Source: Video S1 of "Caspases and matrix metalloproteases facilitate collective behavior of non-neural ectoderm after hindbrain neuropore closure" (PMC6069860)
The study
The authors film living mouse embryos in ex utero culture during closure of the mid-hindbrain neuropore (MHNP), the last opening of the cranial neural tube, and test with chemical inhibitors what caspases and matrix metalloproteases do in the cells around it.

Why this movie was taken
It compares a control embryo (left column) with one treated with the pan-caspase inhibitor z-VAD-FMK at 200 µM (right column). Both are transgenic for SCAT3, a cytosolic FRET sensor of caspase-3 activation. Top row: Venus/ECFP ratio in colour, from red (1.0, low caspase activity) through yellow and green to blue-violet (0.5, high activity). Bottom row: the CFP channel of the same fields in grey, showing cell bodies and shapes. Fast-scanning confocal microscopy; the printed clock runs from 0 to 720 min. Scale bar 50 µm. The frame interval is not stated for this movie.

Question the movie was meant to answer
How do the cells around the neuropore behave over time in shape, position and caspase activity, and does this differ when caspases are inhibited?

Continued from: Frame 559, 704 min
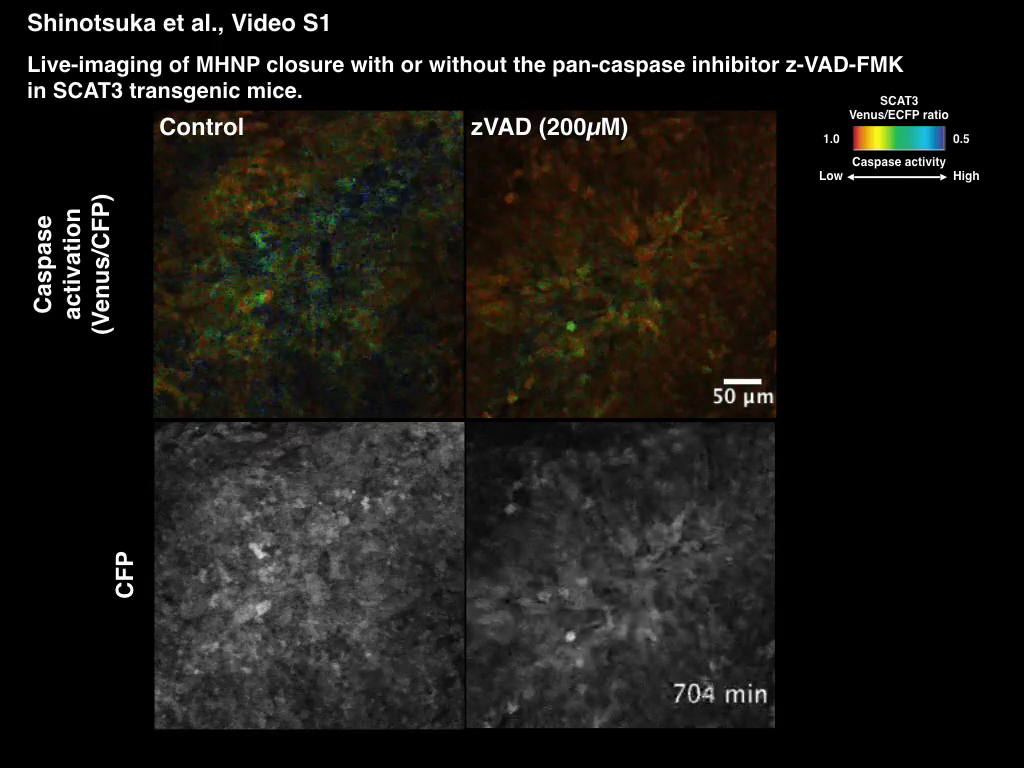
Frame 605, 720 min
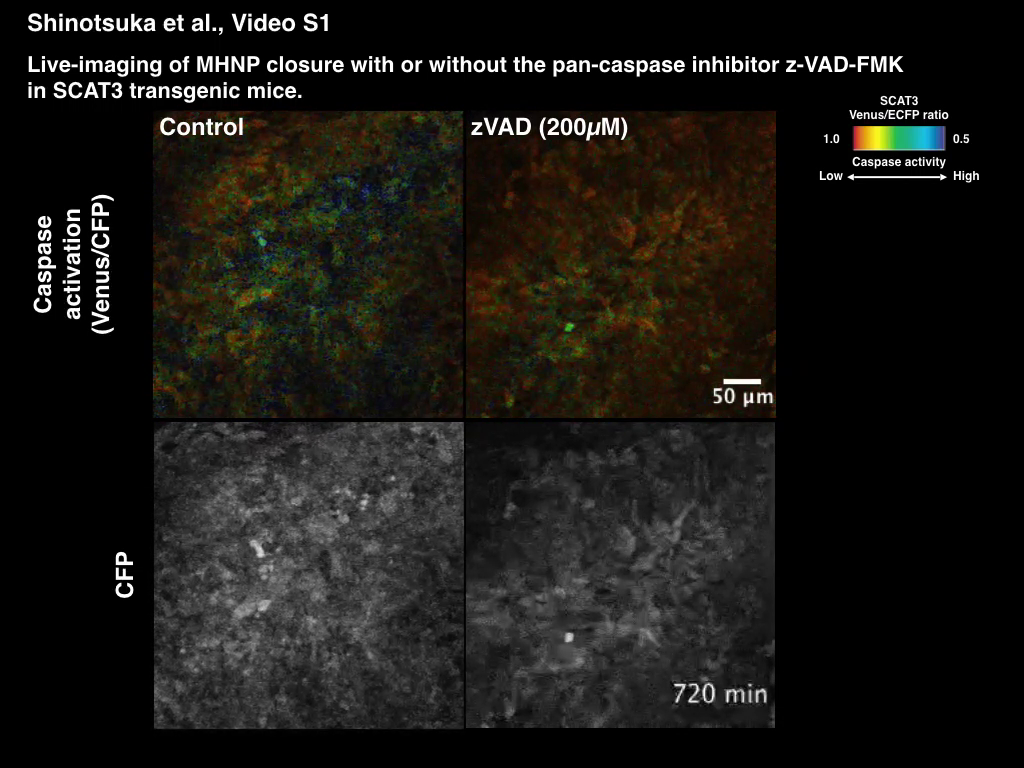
The control midline still holds debris 16 minutes later, while the junction formed under caspase inhibition stays closed. Beside the persistent low-ratio clump, about three small round bodies are now resolved where the tissue was diffusely bright; they may have formed, shifted into focus, or simply become sharper. The scattered bodies along the seam also remain. The nearby seam cell is now an elongated, dimmer body with a compact bright one at its end, both mostly high-ratio. They are probably two neighbours, or one cell rounding at one end, and neither breaks up. The dark oval persists.

In the treated embryo, little changes: the spherical cell keeps its size, brightness and intermediate ratio and still does not break up, which again suits a stalled or slow death. The small rounded cell below it and the high-ratio rounded cell farther out also persist. Elongated cells remain around the junction, now only loosely radial. Overall, inhibition suppresses most visible fragmentation without preventing closure; whether it causes the delay cannot be decided from one pair with unequal starting gaps.

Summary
The mouse MHNP closes as two neural folds approach the dorsal midline, and their rim cells meet at both ends of a spindle-shaped gap and zip it into a seam. In other embryos, surface ectoderm purse strings and crawling toward the gap supply force (PMC8126771). The control opening shortens from about 320 µm at 0 min to 200 µm at 140 min and 65 µm at 196 min, and its slit disappears by about 216 min. A small pit then opens at about 320 min beside a cell that had just fragmented, narrows and reopens, and closes by about 573 min, so apposition precedes stable sealing. With caspases inhibited, the wider gap also closes, by about 310 min, amid radiating elongated cells. Round cells stud the control rim; some drop to a low SCAT3 ratio and break up 20-50 minutes later, before closure (about 84 then 105 min) and after it (255 then 278 min; 430 then 470 min). Others stay high-ratio and change shape again. Debris persists to 720 min. Treated cells mostly remain intact; one junction cell rounds up, reaches an intermediate ratio by about 604 min and persists unbroken.

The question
The movie answers partly. Rim cells advance, round up or elongate, and point toward the gap. In the control, some activate caspase and then fragment. With z-VAD-FMK, convergence and elongation continue with little visible fragmentation, so full caspase activity is probably not required for this last step; the inhibitor's completeness is unproven. Mouse embryos lacking Casp3 or Apaf1 fail to close the midbrain and hindbrain (PMC6162505), so caspases may matter earlier, during fold bending. Round, high-ratio control cells suggest that rounding need not mean apoptosis. Treated closure comes about 95 minutes later, from a gap that started roughly twice as wide. Compared from the same open area (about 4,000 µm²), it still takes about 165 rather than 105 minutes. However, the study's nuclear-labelled embryos vary widely: three controls close between under 100 and about 340 min, and a wide z-VAD gap narrows to a slit by 200 min. One embryo per condition here leaves a caspase effect on speed unresolved.

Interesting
Elongated cells become steadily more radial around the treated gap, peak at about 296 min as it shuts, and lose nearly all of that alignment by 720 min. The rise and fall with closure suggests stretching by tension, or crawling, that relaxes afterwards. The pattern is clear, its cause uncertain; laser ablation and single-cell tracking with actomyosin inhibition could separate these. Nuclei also radiate around the wider gaps of nuclear-labelled controls, so its weakness in this control probably reflects the narrow gap rather than the drug's absence.

The compact control seam cell starts at an intermediate ratio that falls after about 120 min, yet it never fragments and vanishes within about two minutes at 321-323 min. It resembles the caspase-positive round cells that cling to the folds and then detach (PMC6162505). I am moderately sure of this; imaging in depth, with a membrane-integrity dye and labelled phagocytes, would test shedding against engulfment.

The ratio falls diffusely along the control midline, mostly between about 200 and 500 min, and then levels off. The treated junction falls less and recovers, and tissue away from the treated seam hardly changes. Uniform Venus bleaching alone therefore fits poorly, but dim signal, depth or sublethal caspase activity could each explain it, so confidence is low. A non-cleavable SCAT3 control and cleaved caspase-3 staining would distinguish them.

